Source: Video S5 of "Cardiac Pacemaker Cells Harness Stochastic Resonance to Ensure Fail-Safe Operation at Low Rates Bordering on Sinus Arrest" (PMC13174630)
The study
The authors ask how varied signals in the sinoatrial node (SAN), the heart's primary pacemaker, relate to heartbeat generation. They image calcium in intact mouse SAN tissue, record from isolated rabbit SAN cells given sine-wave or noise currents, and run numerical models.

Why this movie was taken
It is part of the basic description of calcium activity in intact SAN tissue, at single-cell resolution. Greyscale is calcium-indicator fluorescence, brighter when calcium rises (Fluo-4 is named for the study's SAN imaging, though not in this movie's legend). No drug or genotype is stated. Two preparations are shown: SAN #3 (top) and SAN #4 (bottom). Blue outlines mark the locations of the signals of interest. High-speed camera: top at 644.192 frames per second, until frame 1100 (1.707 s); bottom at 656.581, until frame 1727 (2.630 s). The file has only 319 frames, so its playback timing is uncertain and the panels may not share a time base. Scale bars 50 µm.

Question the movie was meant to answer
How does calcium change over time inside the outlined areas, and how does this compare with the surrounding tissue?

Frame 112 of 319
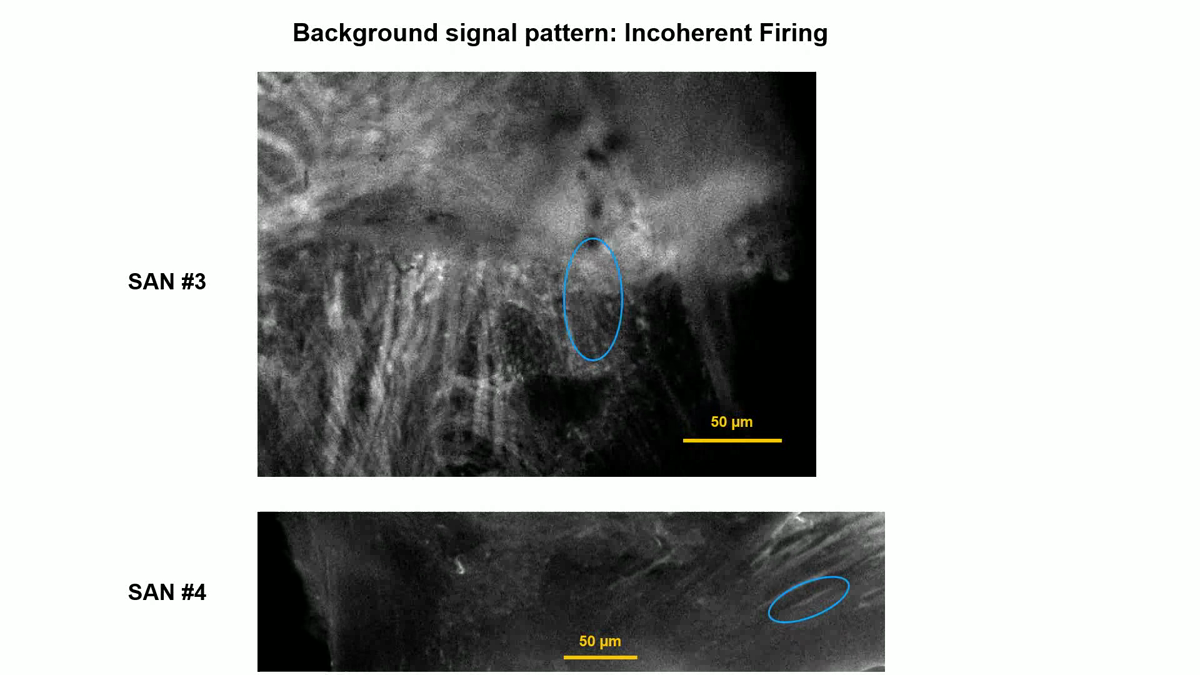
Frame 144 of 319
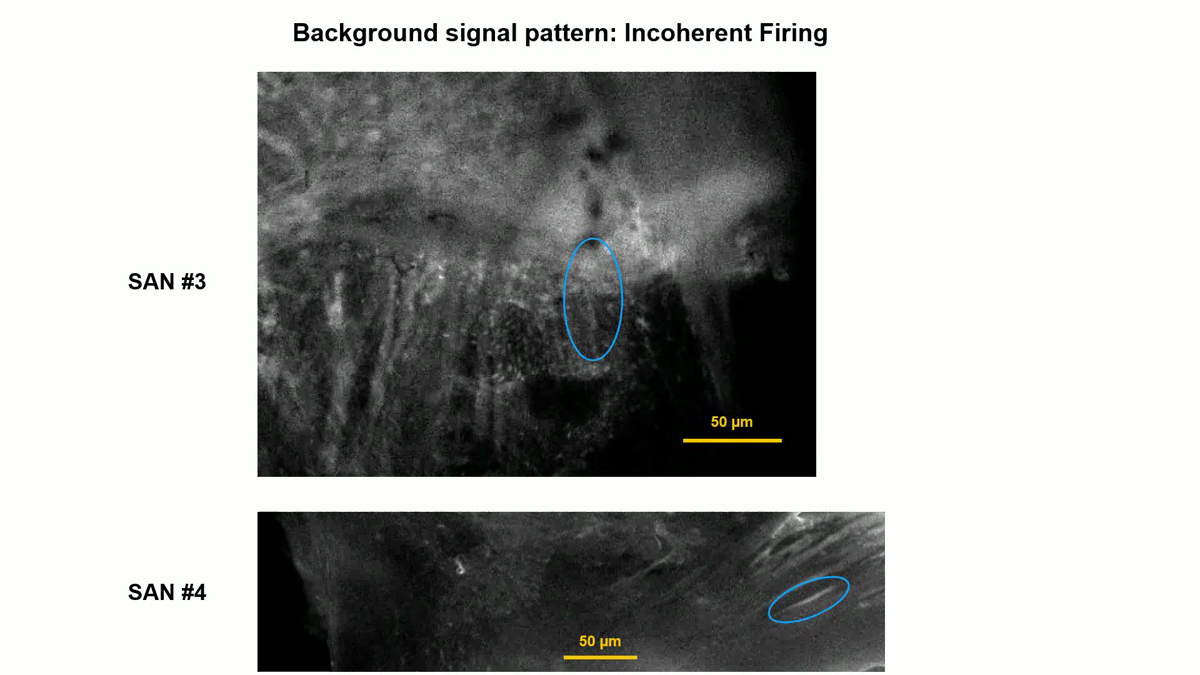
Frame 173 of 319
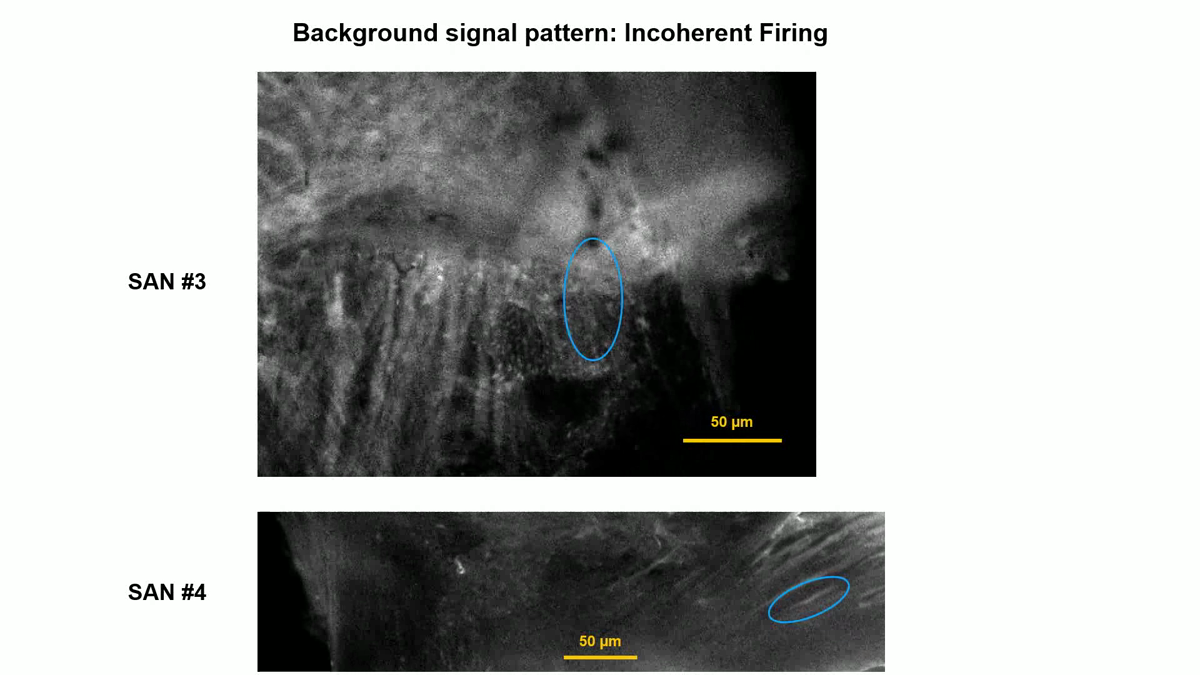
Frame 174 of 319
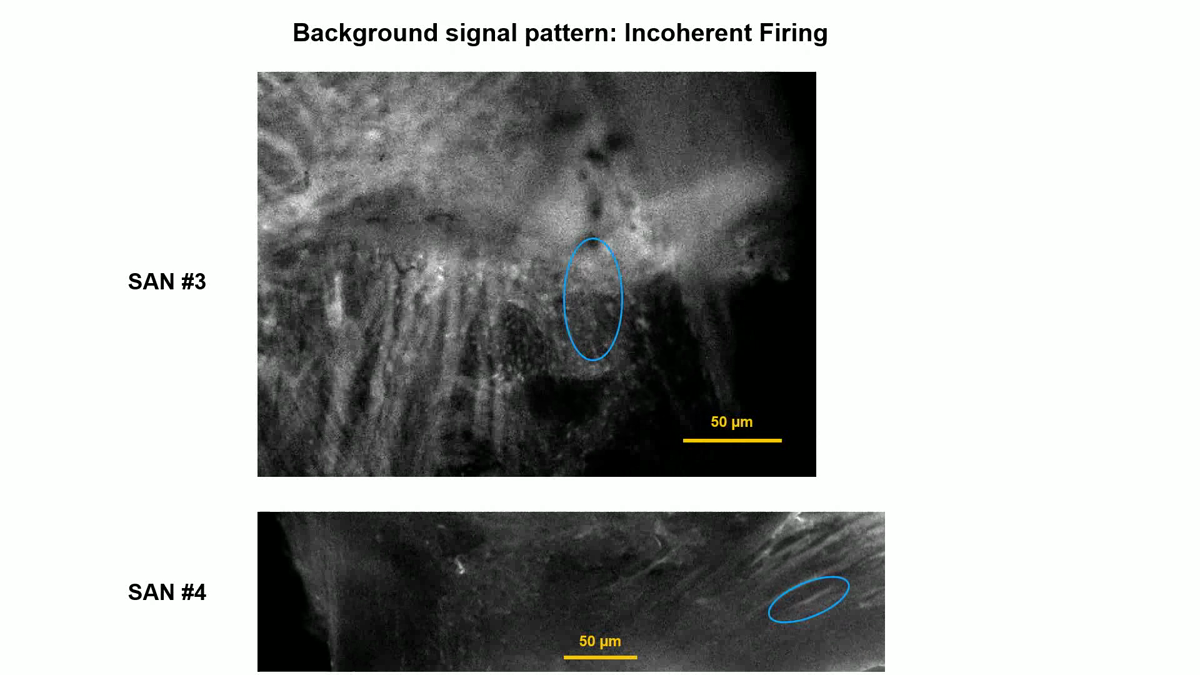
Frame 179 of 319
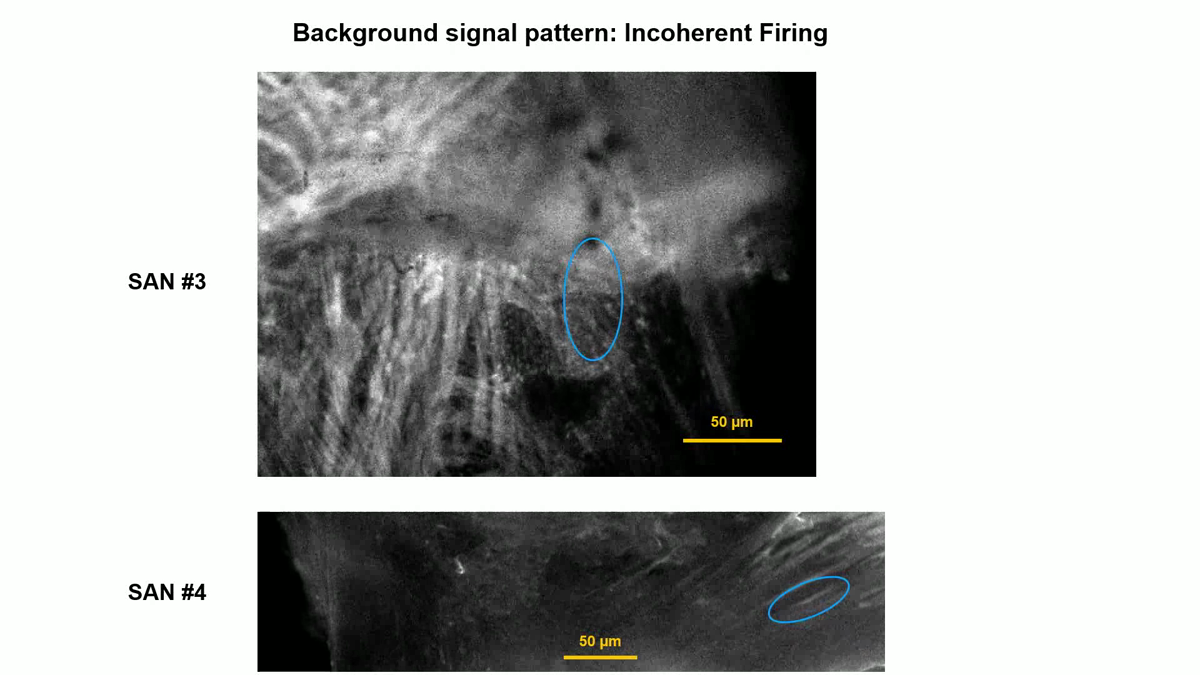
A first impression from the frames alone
A solitary, plateau-shaped calcium event much longer than the network transient. Seen: the signal starts near frame 115, roughly midway between border beats 2 and 3, levels off and stays high until about 150. It spends about 43 frames above half, against about 17 in the border tissue, while adjacent fibres change little. Inference: prolonged or repeated release, slow clearance, several closely spaced firings merging, or a non-myocyte such as an interstitial cell or fibroblast could give this shape. It differs in kind from the brief SAN #3 event, so the single label 'incoherent firing' may cover more than one mechanism.

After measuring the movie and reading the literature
Lone heart-pacemaker cell holds calcium high unusually long
In a beating piece of mouse pacemaker tissue, one slender strip, probably one cell, lit up once between beats, almost all at once along its length, and stayed calcium-high about two and a half times longer than the beat of the tissue border; why it did so is untested.

What could not be tested comes first: no voltage, cell marker, drug or full-rate recording is available, so cause and cell type are open. The finding is one event, in one strip, in one of two preparations.

That event is real. SAN #4 beats every 69 movie frames, with border calcium transients 19 frames wide at half height. Near its far edge one slender strip, about 3 by 33 um, brightens once at frame 116, between two beats, stays flat from about 135 to 150 and has half-fallen by 165. It spends 44 frames above half height against 18 for the border. Display saturation, motion, focus change and repeated frames do not explain it. Nothing else of similar size occurs in the scanned tissue.

Its shape narrows the explanation. The rise is slower than the border's (15 against 5 frames). The fall is not slower: a fitted constant is shorter (8.6 against 13 frames), while level crossings are about equal (9 against 8 frames from 90 to 50%). Slow clearance, one of the first reader's options, is therefore unlikely, and I infer that calcium supply continued and then stopped. All nine segments reach 25% of their rise within frames 117-118, so these are not sub-cells firing in turn, although the fall is staggered (154-169).

Long duration alone is not exceptional. In Video S3, six of six events at two sites were three to four times the network width at many points, but they travelled, shifting 7-12 kept frames over 8-11 pixels. At a third site two of three events started almost together and were also prolonged, though they began with the tissue beat. That weakens any claim to a separate class. The SAN #3 event under the same label is ordinary in width, 19 frames against 22. So the two labelled examples differ in kinetics; a difference in mechanism is untested.

My preferred cause is a prolonged depolarised plateau or sustained release in a weakly coupled myocyte-like cell, about 40%. A fast unresolved burst (22%) is close behind: isolated mouse cells do burst, and a free release train fits to noise, although one to four border-shaped transients fit poorly and no ripple is resolved. A non-myocyte (20%) cannot be excluded.

The source paper shows this event as out-of-step, AP-like firing; Figure 1 does not plot it. The Figure S1 image was not viewed. The nearest opened work is the source itself, and two likely earlier papers were unreadable. What remains new is the measured shape of one event, a moderate exception to its label.

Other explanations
(1) Unresolved burst of ordinary firings, about 22%. For: bursts are recorded in isolated mouse SAN cells (PMC8259512); the fit improves with each added transient (residual 8.95, 4.47, 2.31, 1.64 for one to four, noise 0.8) and an unrestricted release train fits to noise (0.77), which by itself cannot separate a burst from continuous release. Against: no resolved ripple; four border-shaped transients still miss by twice the noise.
(2) Non-myocyte (interstitial, glial, fibroblast, vascular), about 20%. For: thin, isolated, slow rise, no clear own beat-locked signal. Against: no marker; a spindle shape also fits SAN cells.
(3) Slow wave of the S3 kind, about 10%. For: similar relative duration; 2 of 9 measured S3 events started nearly together over 21 px. Against: 6 of 6 clear travelling events shifted 7-12 kept frames (14-24 movie frames) over 8-11 px, whereas here 25% onset differs by 1 frame over 48 px. Multi-site initiation is not excluded.
(4) Slow clearance, about 3%: fall no slower than the border's.
(5) Dye saturation, about 3%: display saturation excluded; dye saturation should steepen the rise.
(6) Focus, motion, splicing, codec, about 2%; codec persistence could contribute to the raised late baseline.
(7) Sub-cells firing in turn: contradicted by 9 of 9 segments; stacked cells not excluded.

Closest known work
Nearest opened: PMC13174630 (source, opened in passages). Same event shown, labelled out-of-step AP-induced transient; its Video S3 shows long local waves. What is left as new: only the measured flat-topped, near-simultaneous, 2.4x shape of this one event.
PMC8259512 (opened, passages): isolated mouse SAN myocytes with tonic, burst, irregular and local-only calcium modes; burst is a rival; no plateau event in the passages read.
PMC7641277 (opened, passages): confocal calcium in intact mouse SAN, firing and non-firing cells, subthreshold signals; no prolonged solitary whole-cell event in the passages read.
PMC13419512 (opened, passages): cultured S100B-associated SAN cells; no calcium transients in the passages returned.
PMC9665107 (Bychkov 2020): probably closest, not in the open collection, unread. PMC9665104 (Bychkov 2022, S100B interstitial cells): seen only in a reference list, unread.
PMC5343932: title and abstract only, interstitial-cell calcium review.

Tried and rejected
Rejected: slow clearance; display saturation, motion, focus change, repeated frames; one to three border-shaped transients; simple travelling wave.
Went against my reading: clearance is faster only by the fitted constant, about equal by level crossing; an unrestricted release train fits to noise; plateau SD 0.97 exceeds two of three baseline windows; late baseline stays raised by 12%; half-fall is staggered (154-169), so the end is less synchronous than the start; 2 of 3 S3 events at one site were near-simultaneous and prolonged.
Not built on: a foot before onset (16.2 against 14.7-15.2). Absolute time unsettled: if 319 frames span 2.63 s the event is about 0.36 s and beats 0.57 s apart, but the playback step is unknown, so ratios are used. S3 automated axes failed at crowded sites (a check and last panel of) and are not counted.

